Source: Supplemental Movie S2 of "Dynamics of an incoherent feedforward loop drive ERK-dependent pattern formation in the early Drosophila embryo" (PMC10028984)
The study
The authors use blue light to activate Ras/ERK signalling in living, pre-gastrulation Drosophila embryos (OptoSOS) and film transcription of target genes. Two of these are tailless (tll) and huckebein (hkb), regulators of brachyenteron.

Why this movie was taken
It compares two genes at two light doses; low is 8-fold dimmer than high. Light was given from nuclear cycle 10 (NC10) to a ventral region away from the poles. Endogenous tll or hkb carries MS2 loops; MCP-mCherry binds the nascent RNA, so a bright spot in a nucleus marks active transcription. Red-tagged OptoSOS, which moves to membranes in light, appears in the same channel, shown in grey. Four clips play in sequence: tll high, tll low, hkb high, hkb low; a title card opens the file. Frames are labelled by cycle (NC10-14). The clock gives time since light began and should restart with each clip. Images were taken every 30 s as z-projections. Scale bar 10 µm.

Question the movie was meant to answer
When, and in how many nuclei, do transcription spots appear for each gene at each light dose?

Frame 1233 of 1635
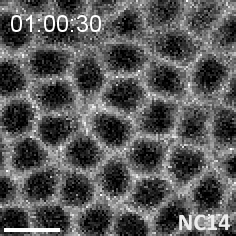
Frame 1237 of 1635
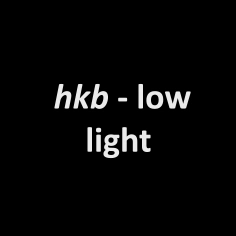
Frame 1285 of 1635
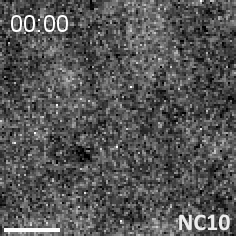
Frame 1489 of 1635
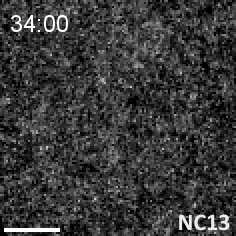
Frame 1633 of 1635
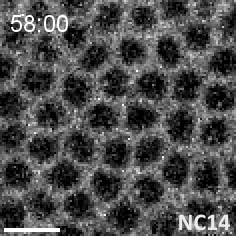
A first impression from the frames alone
Dim-light hkb onset coincides with mitotic exit, then closes within about six minutes. Seen: sharply defined NC13 nuclei at 27:00-28:30 hold no convincing hkb spot after nearly half an hour of light. Spots then appear at 40:00-46:00 as NC14 nuclei form, and none is convincing from 51:00. If ERK output simply accumulated past a threshold, there is no obvious reason for onset to coincide with nuclear re-formation or for the gene to close under continued light. Inference: mitosis may clear Capicua or another repressor from the locus, opening a short permissive window before it rebinds. Alternatives are a general rise in genome activation at NC14, or missed weak NC13 bursts.

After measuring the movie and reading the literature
Dim-light hkb mostly fires in early cycle 14
In one embryo under dim light, spots of hkb transcription cluster in the first five minutes of nuclear cycle 14, as the paper reports; two possible spots just before the preceding division, and two of four bursting embryos in the paper's own plot already active in cycle 13, speak against that division being needed to open the gene.

Two tests that the mitosis idea needs cannot be run here: no movie varies dim-light start within a cycle, and none opened shows Capicua through mitosis. Dim-light hkb is one clip of one embryo.

ERK relieves repression of tll and hkb. With dim light from NC10, hkb stays silent for half an hour, then spots appear as NC14 nuclei form. That cluster is real: 16 detections at six sigma in the first five minutes of NC14, in 8 of 10 time points, against 0 of 41 time points in NC10-12, 0 of 15 in mitosis 13 and 1 of 23 in NC13.

Two details are weaker than first reported. At 30:00 and 30:30, just before mitosis, two different nuclei hold a compact spot: 2 of 39 nucleus-frames above 5, against 0 of 229 earlier in NC13 and 0 of 435 in NC10-12. I treat them as likely, not established, because each lasts one frame and the same test gives occasional hits in late NC14 (3 of 593). That test also misses known tll spots in early NC14 (0 of 285) and does not show the sharp hkb cluster (4 of 295, then 4 of 347). The end is a tail, with detections at 48:00 and 49:30, and recovery of pasted spots falls from 0.88 to 0.44, so some closure is lost visibility.

The rhythm is not peculiar to hkb. tll in dim light falls silent at each division, returns with nuclei and fades in NC14. Resumption within minutes of mitosis is known for other genes.

The paper reports the substance: low-light hkb is low or absent until NC14 and declines after 15 minutes. Fig. 2C cuts both ways: of four bursting low-light embryos, two have about 40% of nuclei on in NC13, so mitosis 13 was not required, and two are near zero until NC14. Fig. S1A shows no hkb without light; Fig. S2D shows gradual decline at both doses.

In Movie S4, bright light from NC13 gives 31 of 48 nuclei on at 4.2 minutes of NC14; from NC14, never more than 2 of 44. Entering NC14 is not sufficient. The experiment leaves a mitotic aid open, since the late start also skips the division.

My inference, about 70%, is the authors' dose-dependent delay with mitotic silence superimposed, then general NC14 loss of sensitivity. Slow Capicua loss (Fig. S6) is a possible cause that these movies do not test. The finding is ordinary and already in the paper.

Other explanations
1. Mitosis 13 clears Capicua or another repressor, opening a brief window (about 8%). For: detections begin 30 s after the NC14 label; 2 of 4 bursting low-light embryos are near zero before NC14. Against: the other 2 of 4 burst in NC13. Not excluded by Movie S4, since light begun in NC14 both misses the division and shortens exposure. No movie opened shows Capicua.
2. Stage-dependent rise in hkb sensitivity or genome activation at NC14 (about 15%). For: the same NC14 jump in low light. Against: 3 of 7 low-light embryos stay off in NC14, high light drives hkb in NC12-13, and light begun in NC14 gives at most 2 of 44 nuclei on.
3. Missed weak NC13 bursts and hidden late NC14 bursts explain the whole pattern (about 7%). For: poor recovery of weak spots in NC13 (0.28) and falling recovery in NC14; the per-nucleus test shows no sharp cluster. Against: bright spots recovered at 0.88 in both NC13 and early NC14, and 16 against 1 detections.

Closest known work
Nearest: PMC10028984, the source (opened). Same: late low-light hkb onset and NC14 decline, plotted over embryos. Differs: explained by integrated ERK dose and possibly slow Capicua loss; no mitosis gate. Left as new: only the untested point that its NC14-start experiment also skips the division.
PMC8897465, Bellec 2022 (passages opened): post-mitotic reactivation and memory in NC14; gene scyl, GAF bookmarking; no ERK or Capicua.
PMC12754778, Cho and O'Farrell 2025 (passages opened): transcription resumes about 3 min after mitosis, hb spots within 5 min; Brd4/Cdc7, not hkb.
PMC13252119, 2026 preprint (passages opened): ERK dose and Abd-B; those passages do not treat hkb onset across mitosis.
PMC10482391, the journal version: not in the open collection.

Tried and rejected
My first version said hkb starts before mitosis 13; running the per-nucleus test over all clips showed occasional hits above 5.5 in late NC14 and failure on a known positive, so that claim is reduced to likely. 5-sigma threshold: noise peaks in every phase. Inverted-image control: zero detections, but noise is skewed upward, so NC10-12 and mitosis were used as nulls. hkb-high whole-frame counts before 17:30 are dominated by membrane patches and were not used. Frozen frames: none in hkb low, frame-to-frame difference about 30-43 grey levels. Figure files are not on the sandbox disk, so Fig. 2B could not be matched to a frame.

